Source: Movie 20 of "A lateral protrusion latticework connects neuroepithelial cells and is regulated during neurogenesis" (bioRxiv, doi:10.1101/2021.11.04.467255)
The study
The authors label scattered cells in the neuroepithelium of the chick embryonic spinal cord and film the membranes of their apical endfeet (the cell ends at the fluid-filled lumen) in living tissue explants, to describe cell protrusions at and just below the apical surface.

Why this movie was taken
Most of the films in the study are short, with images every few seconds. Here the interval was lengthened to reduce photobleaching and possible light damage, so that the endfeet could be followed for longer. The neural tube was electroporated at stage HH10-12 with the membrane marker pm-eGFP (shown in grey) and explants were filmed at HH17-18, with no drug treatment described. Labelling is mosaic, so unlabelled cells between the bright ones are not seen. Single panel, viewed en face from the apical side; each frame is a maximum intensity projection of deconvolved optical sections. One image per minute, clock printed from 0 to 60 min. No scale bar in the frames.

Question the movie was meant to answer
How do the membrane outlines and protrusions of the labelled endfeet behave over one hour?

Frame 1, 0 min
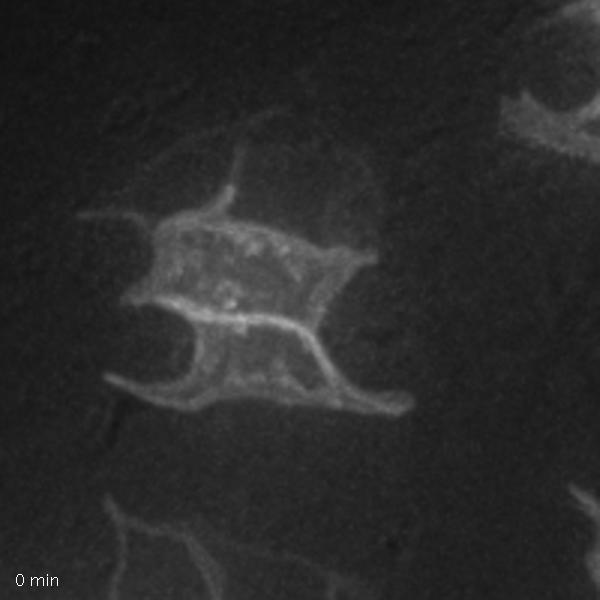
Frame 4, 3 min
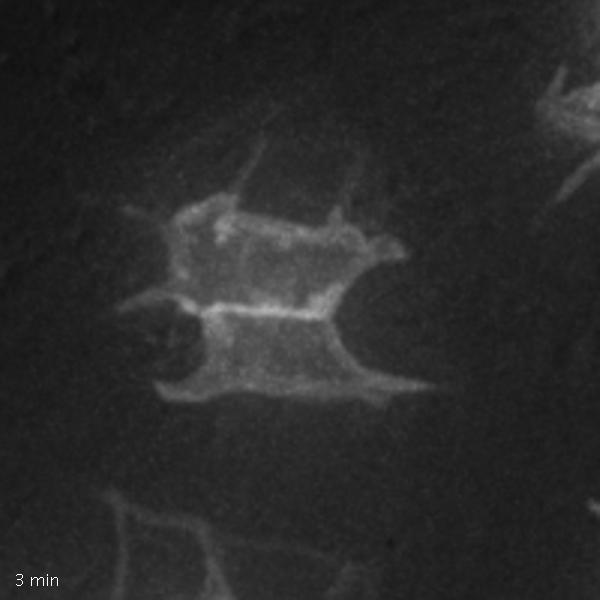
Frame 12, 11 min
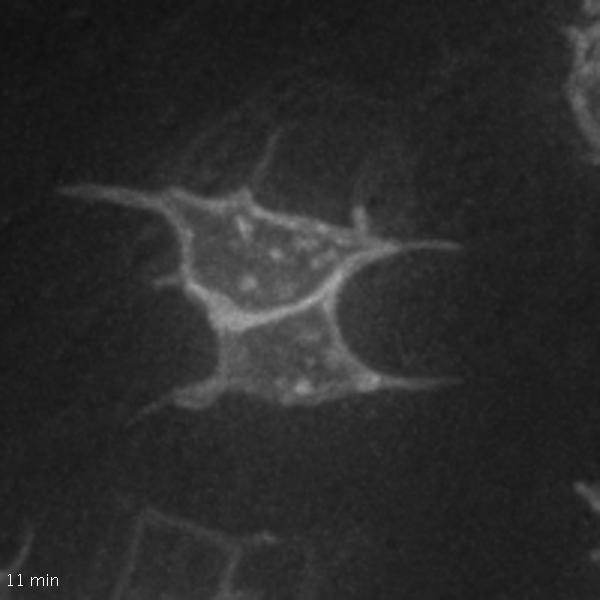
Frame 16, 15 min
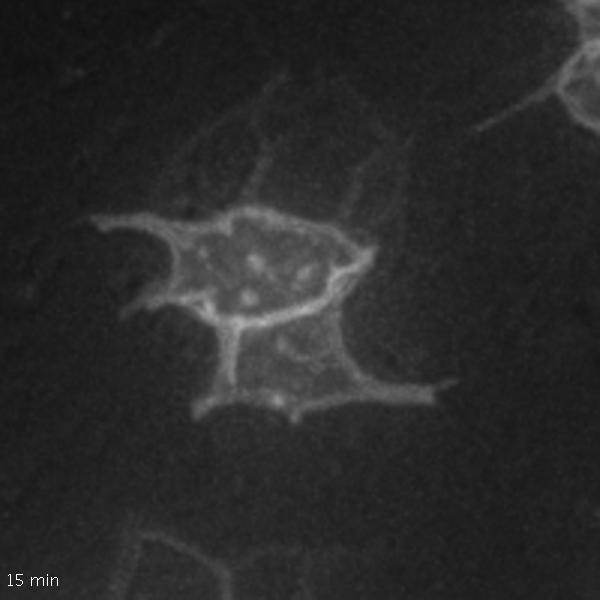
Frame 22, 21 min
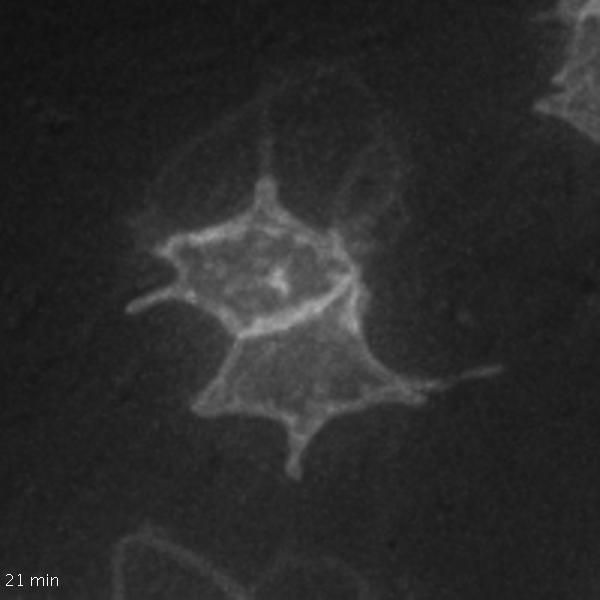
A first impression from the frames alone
The bright overlap at the junction's end seems to alternate between the two cells' flanks, as if each cell in turn reaches along the other. Seen: extra-bright membrane continues from this border end down the smaller endfoot's flank at 0 min. It lies up the larger endfoot's flank at about 8-13 min, on the smaller cell's flank again at 22-29 and 32-35 min, and on the larger cell's side as a triangular patch or strip at about 39-48 min. It is a lobe on the smaller flank at 52-54 min, and at 56-58 min it gathers on the larger side and then spans the border. The notes treat the bar mainly as the larger cell overlapping the smaller; the whole series looks more like a two-way exchange. Inference: both cells may send small sheets or arms over or under each other at one three-cell corner, or the corner may zip back and forth along a hidden third cell. Folding or tilt of tall lateral membrane could give the same brightness.

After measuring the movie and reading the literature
Bright strips appear on both sides of corners
In one pair of neighbouring neural-tube cells, bright strips of membrane run from the ends of their shared border along one cell or the other, probably short overlapping arms, but neither turn-taking nor arms coming from both cells is shown.

The two claims that most need a test come first, because neither passed. Turn-taking between the cells is not shown. That both cells send arms is not shown either: in the only two-colour pair examined, Movie 10, the green cell's arm is present in 61 of 61 frames, but a magenta ridge along the green cell's left flank is found in 0 of 61. The other flank could not be tested, and a dark gap suggests that those cells may not share a border.

What is seen is narrower. In Movie 20 two bright endfeet share a border, and bright strips of membrane run from its ends along the flanks. At the right end, 12 of 61 frames are bright on the larger cell's side only, 18 on the smaller's only, one on both and 30 on neither; at the left end the counts are 12, 16, 0 and 33. Random 6-pixel errors in the corner keep strips on both sides. The film is unsaturated and has no repeated frames. The reader's smaller-side windows hold in 14 of 16 frames, but the larger-side windows in only 6 of 19.

Bouts change side 8 of 12 and 6 of 10 times, near chance. Some measures favoured exclusion: the left flanks are anticorrelated (-0.30, p 0.020), as are the right ones from frame 9 on (-0.42, p 0.002). But misplacing the corner alone, with nothing changing in the cells, produces -0.74 to -0.83, so I do not count them. The two ends are uncoupled.

The best reading is that short lateral protrusions lie along a neighbour's flank. The brightest strips approach the two-membrane border (up to 148 against 154, ordinary flank 101), and loops, a hollow lobe and a hooked finger look like arms. The authors describe protrusions extending around neighbouring endfeet. A tilted side membrane may explain the smoothest strips, and larger-side strips may be that cell's own folds. One colour and a maximum projection leave ownership, depth and cause untested.

The source prints this field in Fig 6A, with the strip visible but unmarked, and its Fig 9 schematic already allows mutual contacts between immediate neighbours. The nearest paper opened is its published version; similar protrusions are known in mouse cortex. What is left as new is one pair, one hour, strips on both flanks. Two-colour, border-sharing pairs filmed in 3D would decide it.

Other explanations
1) Only one cell makes overlapping arms; larger-side strips are that cell's own folds, ruffles or wide rim: about 0.3. For: larger-side windows 6/19; no reciprocity in Movie 10, 0/61. Against: larger-side strips at both ends, up to 141 on the left.
2) Tilted or folded lateral membrane seen in projection: about 0.2 as main cause. For: maximum projection; smooth continuation of the border at f1, f33-35. Against: loops and free hooks.
3) The three-cell corner zips along the hidden cell: about 0.08. For: smooth bend at f1. Against: by eye the kink stays while the strip runs past it (f33-35); rho -0.05 with corner row, though corners were hand-read.
4) Co-ordinated turn-taking or mutual exclusion: about 0.05. For: the nominally significant anticorrelations listed above. Against: bout order near chance, corner error alone gives -0.74 to -0.83.
Probabilities overlap, since several may act in different frames. Saturation, bleaching and repeated frames are excluded.

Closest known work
Nearest: PMC8995095, published version of the source (opened, passages read): same structures, arms around neighbouring endfeet. Left as new: an hour-long record of one border with strips on both flanks at both ends, N = 1 pair.
PMC5931692 (opened, passages): mouse cortical progenitors extend lamellipodia-like protrusions within about 5 um of the apical surface from almost all non-M-phase processes; no pairwise exchange in passages read.
PMC6119192 (opened, passages): zebrafish endothelial junction-based lamellipodia oscillate, median 6 min; differs in tissue and is a directed ratchet.
PMC10173786 (opened, passages): lamellipodia-like protrusions at MDCK adherens junctions.
Not opened, listing only: PMC5738342, PMC11789279.

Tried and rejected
Automatic tracing of the border end misplaced corners (e.g. f26, f40) and was replaced by hand-read corners, then tested with jitter and five thresholds. No reliable period or coupling of the two ends was found. Flank anticorrelation rejected as evidence: corner error alone gives -0.74 to -0.83. Reciprocity in Movie 10 tested: 0 of 61. Controls 26 and 27 unsuitable for a firm negative. Membrane-sum test invalid in maximum projections.

